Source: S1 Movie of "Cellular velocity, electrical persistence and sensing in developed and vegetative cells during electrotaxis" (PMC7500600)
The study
The authors place Dictyostelium discoideum amoebae in a microfluidic channel, apply a DC electric field, and measure cell speed, direction of movement and response to changes of the field, comparing cells at different stages of starvation.

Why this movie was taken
It is part of the basic description of developed cells in the field. The cells are wild-type AX2, starved for 5 hours with cAMP pulses. They are unlabelled and filmed in transmitted light (the methods say bright field), in a single panel. The field in the study is 7 V/cm, and its polarity is reversed after 60 min in this movie. A slow buffer flow along the channel washes away secreted signals. The black arrow points left in the first frame and right in the last; it presumably marks the field direction, but the caption does not explain it. Images every 20 s for 2 h; printed clock 00:00:00 to 02:00:00 (h:min:s). No scale is given.

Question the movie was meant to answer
How do the cells move and what shapes do they take in the electric field, and does anything change when its polarity is reversed?

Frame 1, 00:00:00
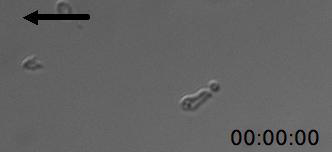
These are starved Dictyostelium amoebae, which normally gather by crawling toward cAMP pulses released by their neighbours. In this species, five hours of starvation with cAMP pulses is known to induce cAMP receptors and adhesion proteins and to turn loosely shaped feeding cells into polarized ones. Arp2/3-driven actin polymerization pushes out a front, while myosin II contracts the rear and suppresses pseudopods along the sides. Here the buffer flow should carry secreted cAMP away, leaving the electric field as the main imposed cue. Developed Dictyostelium generally crawl toward the cathode; how they sense the field is unresolved. Reversing the polarity will test whether a polarized cell turns its existing front around or builds a new one at its old rear.

At the start, the cells are sparse and differ in shape. One is elongated, as expected of a developed cell, with a small round body touching its narrower end, possibly a rounded cell; one frame cannot show whether they adhere. A smaller, angular cell has a blunt end toward the arrowhead and a tapered end away from it, perhaps front and tail. A third, partly hidden by the arrow, looks round. Shape alone does not establish direction, so no response to the field can be claimed yet.

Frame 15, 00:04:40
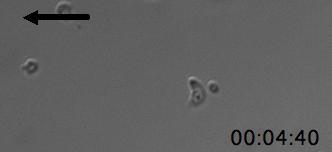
The cells are remodelling their actin cortex without yet travelling with the arrow. The elongated cell gives up its long axis within about three minutes: its end nearest the arrowhead draws in, probably by myosin II contraction, while the end beside the round body bends away and pushes out small, ragged projections, probably new actin-driven pseudopods. By 04:40 the cell is a crescent with a blunt projection pointing across the field and slightly toward the arrowhead. Its middle has barely moved, so two ends may be competing rather than one front leading.

A gap now separates it from the round body, which stays put and keeps its shape; any adhesion was weak, and that body may be an inactive or dying cell. The smaller cell loses its taper, rounds up and then extends a small bump toward the arrowhead, so its earlier "front and tail" were not stable. One bump does not show field sensing: reorientation may just be starting, or this may be spontaneous pseudopod activity.

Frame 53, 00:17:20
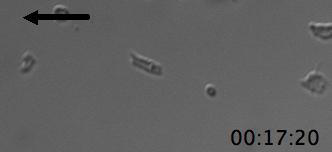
The elongated cell settles its competing ends into one axis and crawls toward the arrowhead, though obliquely. The blunt projection it held at 04:40 becomes the front, while the opposite end narrows into a tail by 09:00. The cell advances about one and a half body lengths, presumably with actin polymerization driving the front and myosin II retracting the tail. A side projection at 11:00 is gone by 13:00 without changing the course, as expected if the front dominates and the flanks are suppressed. By 17:20 progress has paused; the front is notched and the tail blunter, so polarity may be loosening.

The round body barely shifts, so flow is not simply sweeping objects along, although flow-guided crawling remains possible. The smaller cell keeps swapping projections without net progress, so its earlier bump was probably spontaneous. Broad, ragged cells enter from the side opposite the arrowhead, but any cell entering there must move that way. One persistent crawler suggests, but does not establish, electrotaxis.

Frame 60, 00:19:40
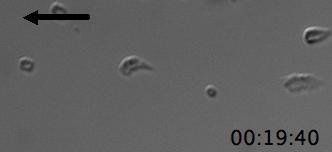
Three amoebae now extend fronts facing the arrowhead. The lower of the two entering cells shows how: a small point grows by 18:00 into a narrow-necked pseudopod, and by 19:00 most of the cell body has shifted into it, leaving a thin, faint rear that is drawn into a tail. Actin polymerization probably builds the pseudopod while myosin II contraction pushes cytoplasm forward; a pressure-driven bleb could also start it, and 20 s sampling cannot tell them apart. A fine spike on its flank fades as this axis takes over. The upper entering cell smooths its ragged edge into a rounded front with a tapering tail, though its front hardly advances after 18:40.

The central cell's pause proves brief: it advances mostly between 18:00 and 18:40, swings closer to the arrow's axis and regains a sharp tail, so its polarity was reorganizing rather than being lost. The smaller cell still makes no net progress. Agreement among three cells strengthens the case for electrotaxis, but only the reversal can separate the field from flow.

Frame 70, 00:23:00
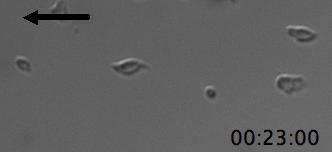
The amoebae keep their overall bias toward the arrowhead while rebuilding their fronts repeatedly. The upper entering cell advances about half a body length by renewing one front: small protrusions form at its leading edge, and a narrow point at 22:20 has become a broader, blunt front by 23:00. Its tail stays opposite, presumably because actin assembly remains confined to that end.

The lower entering cell flattens and extends several thin projections from its front and one flank, then withdraws most of them and becomes compact and more contrasted, probably thicker, after 22:20. Its front gains little ground while its thin rear draws in, so the cell mainly shortens and its polarity is still being contested. Even so, its longest projection points obliquely toward the arrowhead.

The central cell slowly turns its front onto the arrow's axis while keeping its tail, steering an existing front rather than replacing it. The smaller cell shifts only slightly, and the round body remains in place. These differences suggest that directional bias depends on each cell's polarity, but flow guidance remains possible.

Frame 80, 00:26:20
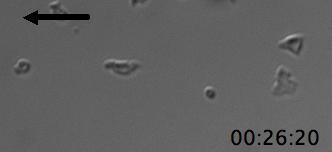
The amoebae now show that front choice is a contest, which the entering cells settle only temporarily. The upper one keeps its tail but sends a projection across the field by 23:40, takes it back by 24:40, then makes another at 25:40. By 26:20 a new point faces the arrowhead while that second projection remains as a rear corner, so the cell gains only about a third of a body length. Its actin assembly is therefore not confined to one end, as I suggested earlier.

The lower entering cell spreads thin behind a broad, ragged front, partly contracts, then extends mainly across the field, probably because its pseudopods compete without one suppressing the others.

The central cell stalls while its pointed front turns blunt, then advances after 24:40; its tail draws in mostly after 25:40, so protrusion and retraction are loosely coupled. The smaller cell keeps swapping bumps in place. Any directional cue seems to bias which pseudopods win rather than dictate where they form, but flow remains an alternative.

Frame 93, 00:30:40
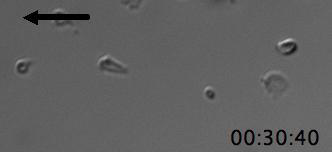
The amoebae show that a front facing the arrowhead need not survive. The upper entering cell loses its point by 27:00, sends out and withdraws an oblique projection, and builds a broader front by 28:40 that has shrunk to a small knob by 29:40. A long thin process shoots out by 30:00, and by 30:40 it too has collapsed and the cell is compact. Its body shifts forward only slightly, so most of each extension is probably pulled back, perhaps because it adhered poorly or because myosin contraction outweighed actin assembly.

The lower entering cell flattens into a thin disc, loses a lateral spike and still creeps about a third of its width toward the arrowhead, so a long, polarized shape is not required for this bias.

The central cell advances until about 28:40. Its front then gives back a little ground and turns obliquely while its tail keeps drawing in, shortening the cell. The smaller cell makes no net progress, and a cell beneath the arrow moves across the arrow's axis, so the directional cue remains weak or unevenly obeyed.

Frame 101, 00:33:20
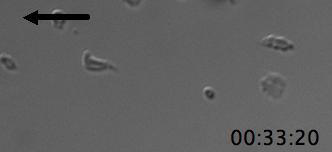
The smallest cell finally converts its shifting protrusions into travel. It puts out a bump facing the arrowhead at 31:00, lengthens along that side by 31:40 and moves about one body length, reaching the edge of the view. It is therefore motile, and its earlier lack of progress probably reflected unstable polarity.

The central cell builds a new point from the arrowhead-facing side of its oblique front and advances roughly half a body length by 32:20, its tail following. The front then turns blunt and raises a projection across the field by 33:20, so even this steady crawler must keep re-choosing its front.

The upper entering cell stretches toward the arrowhead within a minute, then shortens, sends a thin process across the field and loses it within 20 s as it re-elongates. Its rear barely moves throughout, so probably protrusion is working without effective rear release or firm front adhesion. The lower disc reshapes its margin with little gain. The bias now includes a fourth cell, but flow remains unexcluded.

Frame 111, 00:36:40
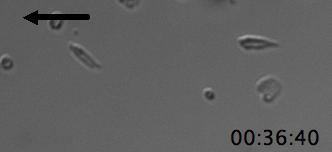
The upper entering cell now couples its rear to its front and crawls as one unit, about half a body length toward the arrowhead. It first sends out an oblique, knobbed process, which is gone by 35:00 as a small point forms on the arrow's axis. The front then stalls and smooths before advancing again after 36:00. The tail follows, so the earlier poor rear release was temporary; probably myosin II contraction now keeps pace with actin-driven protrusion.

The central cell resolves its corner into a single oblique front, and its tail swings in line behind it. It becomes slender and advances steadily, so strong polarity does not require alignment with the arrow.

The smallest cell rounds up without further travel, so its run was brief. The lower disc ruffles mainly along its arrowhead-facing margin, then forms a curled fold on its flank, perhaps a membrane ruffle or macropinocytic cup, and gains little ground. Polarity thus seems to determine how far a cell travels, while the source of the bias remains untested.

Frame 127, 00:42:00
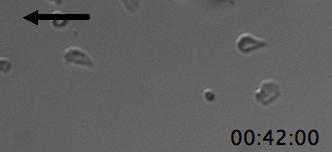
The amoebae keep their polarity but lose speed, because rear retraction now outpaces front advance. The upper entering cell shows this best: its front broadens, puts out a brief oblique corner by 38:20 and then rounds off with almost no gain. Its tail meanwhile draws in, mostly before 40:20, turning a long wedge into a teardrop about a third shorter. Myosin II is probably still contracting the rear while actin assembly is spread across too broad a front to push forward.

The central cell also stalls, so the steady advance I described was brief. Its slender body widens behind a blunt, notched front and swings closer to the arrow's axis while its tail shortens.

The lower disc's curled fold is gone by 37:40, so it was transient, but whether it took up fluid is unclear. The cell then flattens and forms new projections mainly along its arrowhead-facing margin, ending with a thick, high-contrast ruffle there, yet barely moves. Orientation and speed therefore seem separable; flow remains an alternative cue.

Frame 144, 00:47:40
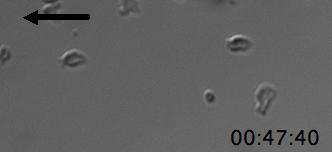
The two more polarized amoebae resume travel once a narrow new front survives, even after losing most of their tails. The upper entering cell draws in its tail and forms a point facing the arrowhead by 45:40, but loses it and sends a process across the field at 46:00. By 46:40 it is nearly round with a second arrowhead-facing point, and this one succeeds: within another minute it has become a broad front and the rear has followed, giving about a third of a body length in net advance. A long tail is evidently not needed to keep the bias; probably the directional cue acts on which new protrusion wins.

The central cell first bends its front across the field, then replaces that hook with an arrowhead-facing point, advancing mainly after 46:40 as its rear shortens.

The lower disc loses its ruffle, briefly rebuilds one at 44:40, then extends a narrow process across the field while its body stays put. The smallest cell also shifts across the field along the edge of the view, so the bias remains uneven.

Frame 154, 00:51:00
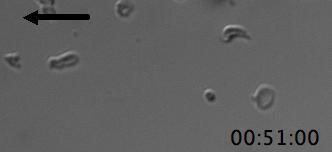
The amoebae can abandon the favoured direction and, in one case, recover it within about a minute. The upper entering cell contracts into a compact, probably thick body by 48:40, then sends a thin process obliquely across the field. By 50:00 the whole cell has stretched along that process, perpendicular to the arrow. It then bends and backs away from the arrowhead, until between 50:40 and 51:00 its body jumps most of a body length toward it and becomes a crescent with a broad end facing the arrowhead and a tapered one opposite. Crawling here rarely covers that distance in 20 s, so it probably swung about a remaining attachment rather than building a new front. Its net gain toward the arrowhead is slight.

The central cell curls its front across the field, then extends on the arrowhead side after 49:20, its front gaining about half a body length while its rear follows less far. The lower disc resorbs its process and forms only a small arrowhead-facing point.

The smallest cell extends away from the arrowhead and crawls back into view, so passive drift cannot explain its motion, though flow could still bias the others.

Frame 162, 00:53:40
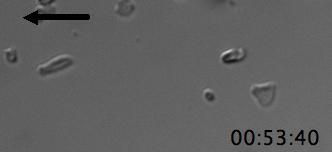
The upper entering cell now probably moves by swinging on a few weak attachments as much as by crawling. Between 51:00 and 51:20 its whole body shifts across the field by most of a body length. By 52:40 it has stretched into a long, bent shape reaching toward the arrowhead. Within the next 40 s that reach collapses and the compact, high-contrast body sits back near its former tail, with no net gain along the arrow. Myosin II contraction probably pulled it toward a surviving rear adhesion, so this looks like a second swing after the one just before 51:00. Simple drift in the flow would not reverse like this, although flow may tug on a loosely held cell.

The central cell contrasts with it: its front extends, gives a little back, then advances after 52:40 while its rear follows, gaining about a quarter of a body length as it becomes slender. Firmer adhesion may be what turns its protrusion into travel. The lower disc loses its point and becomes triangular without travelling; the smallest cell stays compact.

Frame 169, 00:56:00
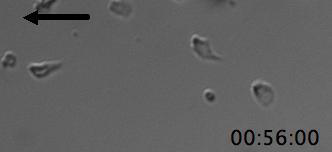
The upper entering cell turns its failed reach into real travel, advancing about a body length toward the arrowhead, nearly all of it in the first 40 s. Its compact body has already left its old rear position by 54:00, as a knobbed, low-contrast process extends obliquely, so the rear attachment I proposed earlier was short-lived. By 54:20 two prongs face the arrowhead from a tapered tail, like the split pseudopods described in chemotaxing Dictyostelium. The tail then creeps forward only slightly while one prong curls across the field. By 56:00 a single broad, oblique front remains; actin may have filled the gap, or one prong may have withdrawn.

The central cell reverses the usual order: its tail shortens until 54:40, then its front advances and briefly splits before settling into a broad wedge. Myosin II contraction may help drive that advance. The lower disc rounds up, briefly forms a ragged arrowhead-facing corner and does not travel.

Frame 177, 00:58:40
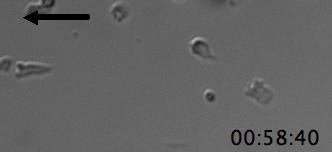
Just before the scheduled reversal, the amoebae still form fronts facing the arrowhead, but only the central cell turns this into clear travel. It swings its oblique wedge onto the arrow's axis by 57:00 and advances about a third of a body length, its tail keeping pace. By 58:20 the broad front has become two prongs, probably because actin assembly persists at both corners while the middle lags.

The lower disc grows a corner bump at 57:00 into a broad arrowhead-facing lobe by 57:40, then flattens and breaks into several ragged projections. Its rear stays put, so its front spreads without the cell travelling, probably because the rear does not release. The upper entering cell does the opposite: it draws in its tail behind a rounded front, and a brief point at 58:20 is lost within 20 s.

These cells provide a useful baseline: two have clear front–rear axes, one is weakly polarized. If the field sets the bias, new fronts should begin to win on the opposite side after the reversal.

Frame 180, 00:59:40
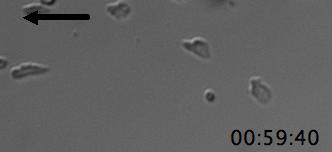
In the last minute before the scheduled reversal, the amoebae renew arrowhead-facing fronts, and this time the upper entering cell keeps one. A small point appears on its rounded front at 59:00 and lengthens into a tapered pseudopod by 59:40, while its thin tail draws into a blunt corner. Probably actin assembly has stabilized where the 58:20 point failed, with myosin II contracting the rear.

The central cell settles its two prongs in favour of the one farther from the arrow, which leads by 59:00. Its front is rounded and single by 59:40, and its tail follows over a modest advance, as expected if competing pseudopods suppress one another.

The lower disc loses most of its ragged arrowhead-facing projections by 59:00 and narrows into a blunt lobe pointing mainly across the field, its rear almost fixed. Another cell, near the arrow's tail, spreads and makes an arrowhead-facing corner. The bias therefore persists unevenly up to the reversal, with flow still unexcluded.

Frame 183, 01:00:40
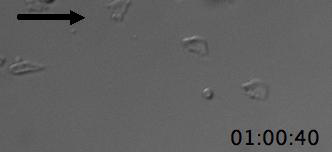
The arrow has flipped by 01:00:00, presumably marking the field reversal, but within 40 s no amoeba has built a front toward the new arrowhead. The central cell keeps its blunt front and its tail on their old sides. Its tail draws in slightly and a small bump appears on its flank beside the old front by 01:00:40, so its polarity outlasts the switch.

The lower disc is more striking: it rounds off its cross-field lobe, then by 01:00:20 puts out a new point away from the new arrowhead. Probably signalling and actin already biased to that side still decide where protrusions win. The upper entering cell's tapered pseudopod shortens and broadens, so it was less stable than I proposed; this could be an early response or ordinary turnover. The cell near the arrow extends across the field.

All objects, including the round body, lose contrast together, so the cells' paler look is a focus change rather than thinning. This lag neither supports nor excludes flow guidance yet.

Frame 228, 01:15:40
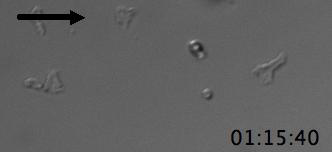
The amoebae now redirect toward the new arrowhead, and the central cell does so by turning a new side front rather than flipping end for end. It keeps its old front and tail until about 01:04:40, then pushes out a projection across the field beside its old front and draws in its tail. By 01:07:00 the whole cell lies across the field, led by that projection; the leading end then bends round, and by 01:08:20 it is a front facing the new arrowhead with the cell's other end trailing as a tail. Probably actin assembly had first to escape the old axis. The cell has travelled nearly one body length by 01:15:40, touching since about 01:12:20 a small cell that entered behind it.

The lower disc loses its old-side point by 01:01:20 yet makes another there by 01:05:40, before projecting the other way by 01:08:00 and gaining about half its width. The upper entering cell becomes compact and strongly contrasted, probably thick and poorly attached, the round body's steady contrast arguing against defocus; it shifts about half a body length toward the old arrowhead by 01:09:00, swings back and ends where it began.

If the flow was unchanged, this reversal favours electrotaxis over flow guidance.

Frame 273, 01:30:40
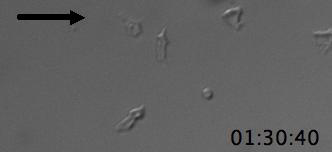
The reversed bias is now sustained travel: four amoebae move with the new arrowhead, still by repeatedly choosing among fronts. A cell near the arrow's tail goes farthest, roughly three to four body lengths. The central cell frees itself from its neighbour by 01:18:00, so their contact made no lasting adhesion. It forks and drifts obliquely until 01:25:40, then trails a tapered tail and covers most of its ground, probably because one actin-rich front has suppressed its rivals. The lower disc advances steadily despite ragged, branching fronts.

The upper entering cell stretches out by 01:18:00 and is a tailed crawler by 01:20:40, so any poor attachment I inferred was temporary. After 01:23:20 it follows a new axis across the field and gains nothing more along the arrow.

The former neighbour leaves against the arrow, and another cell near the arrow barely moves. With the round body fixed, bulk drift is excluded; the cue biases cells without compelling them, supporting electrotaxis if the flow was unchanged.

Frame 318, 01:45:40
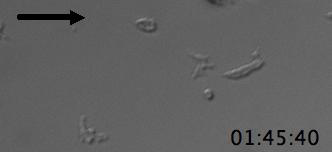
The reversed bias persists while the amoebae keep remaking their fronts. The lower crawler, formerly the central cell, gains two to three body lengths toward the new arrowhead by 01:43:20, although it forks at 01:35:40 and stretches into a knobbed chain at 01:38:00; rival pseudopods thus need not stop travel if those facing the arrowhead win more often. The cell above it gains only about one body length, spread over the interval, and veers across the field toward the lower one after 01:38:00.

The lower cell reaches the round body at 01:38:40 and bends around it for about four minutes, then moves on and leaves it almost unmoved. From 01:40:20 to 01:43:40 the two crawlers also touch on and off. Local cAMP could have drawn them together, but chance is equally possible. By 01:45:40 they are apart, so any adhesion was brief. The lower cell is now long and slender with a tapered rear, suggesting stronger polarity; the other remains branched.

The cell near the arrowhead rounds up by 01:40:40, then lengthens along the arrow with little gain. Another cell leaves across the field, so obedience remains uneven.

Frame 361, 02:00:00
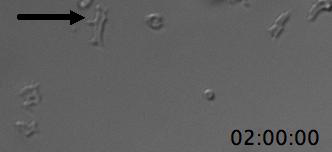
The amoebae end the movie still biased toward the new arrowhead, a full hour after the reversal, while shape and polarity keep changing. The branched crawler becomes a compact bent cell by 01:48:00 and travels about two body lengths by 01:57:40, repeatedly forking. Meanwhile its slender neighbour develops a ragged, split front, so the stronger polarity I inferred was temporary; later crowding makes its identity uncertain. At 01:58:20 the crawler touches a long cell there, and within a minute they have parted, so contact again leaves no lasting adhesion.

A newly entering cell compacts its branches into a long body with a blunt front and tapered rear by 01:55:20, as expected if one actin-rich front suppresses its rivals. It advances about two body lengths, then lies across the field by 02:00:00. The cell near the arrowhead gains little, and another leaves across the field.

The round body stays fixed. Forked, ragged outlines are now commoner than before the reversal, though longer starvation or time in the field could cause that as well as the switch. The polarity reversal therefore probably rebiases front selection without imposing one shape or compelling every cell; if flow was unchanged, this supports electrotaxis.

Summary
Starved *Dictyostelium* amoebae crawl by extending fronts, presumably through actin polymerization, and drawing in their rears, probably by myosin II contraction. Here several possible fronts compete, and an external cue appears to bias which one wins. At 00:04:40 the central cell was bent, with no settled axis. By 00:17:20 it was crawling toward the arrowhead, and by 00:59:40 it had gone about four to five body lengths. An entering cell advanced about three between 00:26:20 and 00:59:40, while a flatter neighbour gained less than one. Fronts repeatedly split, collapsed and were rebuilt, and travel depended on the rear following.

The arrow had flipped by 01:00:00, but old polarity lasted for minutes. The central cell turned through a cross-field position, its front facing the new arrowhead by 01:08:20, and by 01:30:40 four cells had moved that way. This fits the 8–10 min reported for reversal in another wild-type strain at 15 V/cm [PMC6679393]. The bias lasted to 02:00:00, though some cells stalled, crossed the field or left against it.

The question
The movie answers this partly. Cells move intermittently, mostly toward the arrowhead, as wedges, tailed crawlers, discs, crescents or forked forms (00:26:20, 00:47:40, 00:59:40). After reversal the bias switches: 01:00:40 shows the lag, 01:08:20 a reoriented cell and 01:30:40 sustained travel. That change of direction is clear. No single shape belongs to either polarity, but cells become more ragged and forked: outlines fill about 93% of their convex envelope before reversal and about 86% after 01:20:00. The focus change near 01:00:20 explains little of this, as the first minutes after it still give about 91%; longer starvation or time in the field could. The central cell gained about 2.4 body lengths along the arrow in the last 30 min before reversal and about five between 01:15:40 and 01:45:40, too few data for a general speed change. The fixed round body argues against bulk drift, and the switch favours electrotaxis over flow guidance if flow was unchanged. In the paper's F-actin movie the arrow is labelled E and cells first move along it, so if this arrow means the same, these cells move toward the cathode. Few cells, no scale and no field-free control leave the strength of the response and the sensing mechanism unresolved.

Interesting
1. Polarity outlasts the cue. The flat cell made a point on the old side at 01:00:20, lost it by 01:01:20, and made another there by 01:05:40. In the F-actin movie one cell also keeps moving its old way for about three minutes after the switch. Front–rear signalling may hold a memory; a polarity memory of about 2 min, held by rear myosin, is known in this species [PMC7877599], so this lag is rather long. The lag is clear; memory is a guess. Test with Ras or PIP3 and actin reporters through repeated reversals, in wild type and in mutants lacking GbpC, the cGMP-binding protein behind that memory.

2. Orientation and travel separate. The flat cell formed arrowhead-facing lobes with its rear almost fixed (00:57:40), and the upper cell reached out and fell back (00:53:40) or jumped most of a body length in 20 s (00:51:00). Adhesion or rear release may limit speed. I am fairly sure of the separation, unsure of the cause. Test with interference reflection or traction imaging and myosin II- or talin-null cells.

3. Contacts did not last. Crawling cells touched from about 01:12:20 for five minutes, on and off between 01:40:20 and 01:43:40, and for under a minute at 01:58:20, then parted, although adhesion proteins are expected at this stage. Flow, the field or incomplete development may weaken adhesion. Confidence is low with three contacts. Test by measuring contact duration with field and flow varied separately, and checking csA expression.

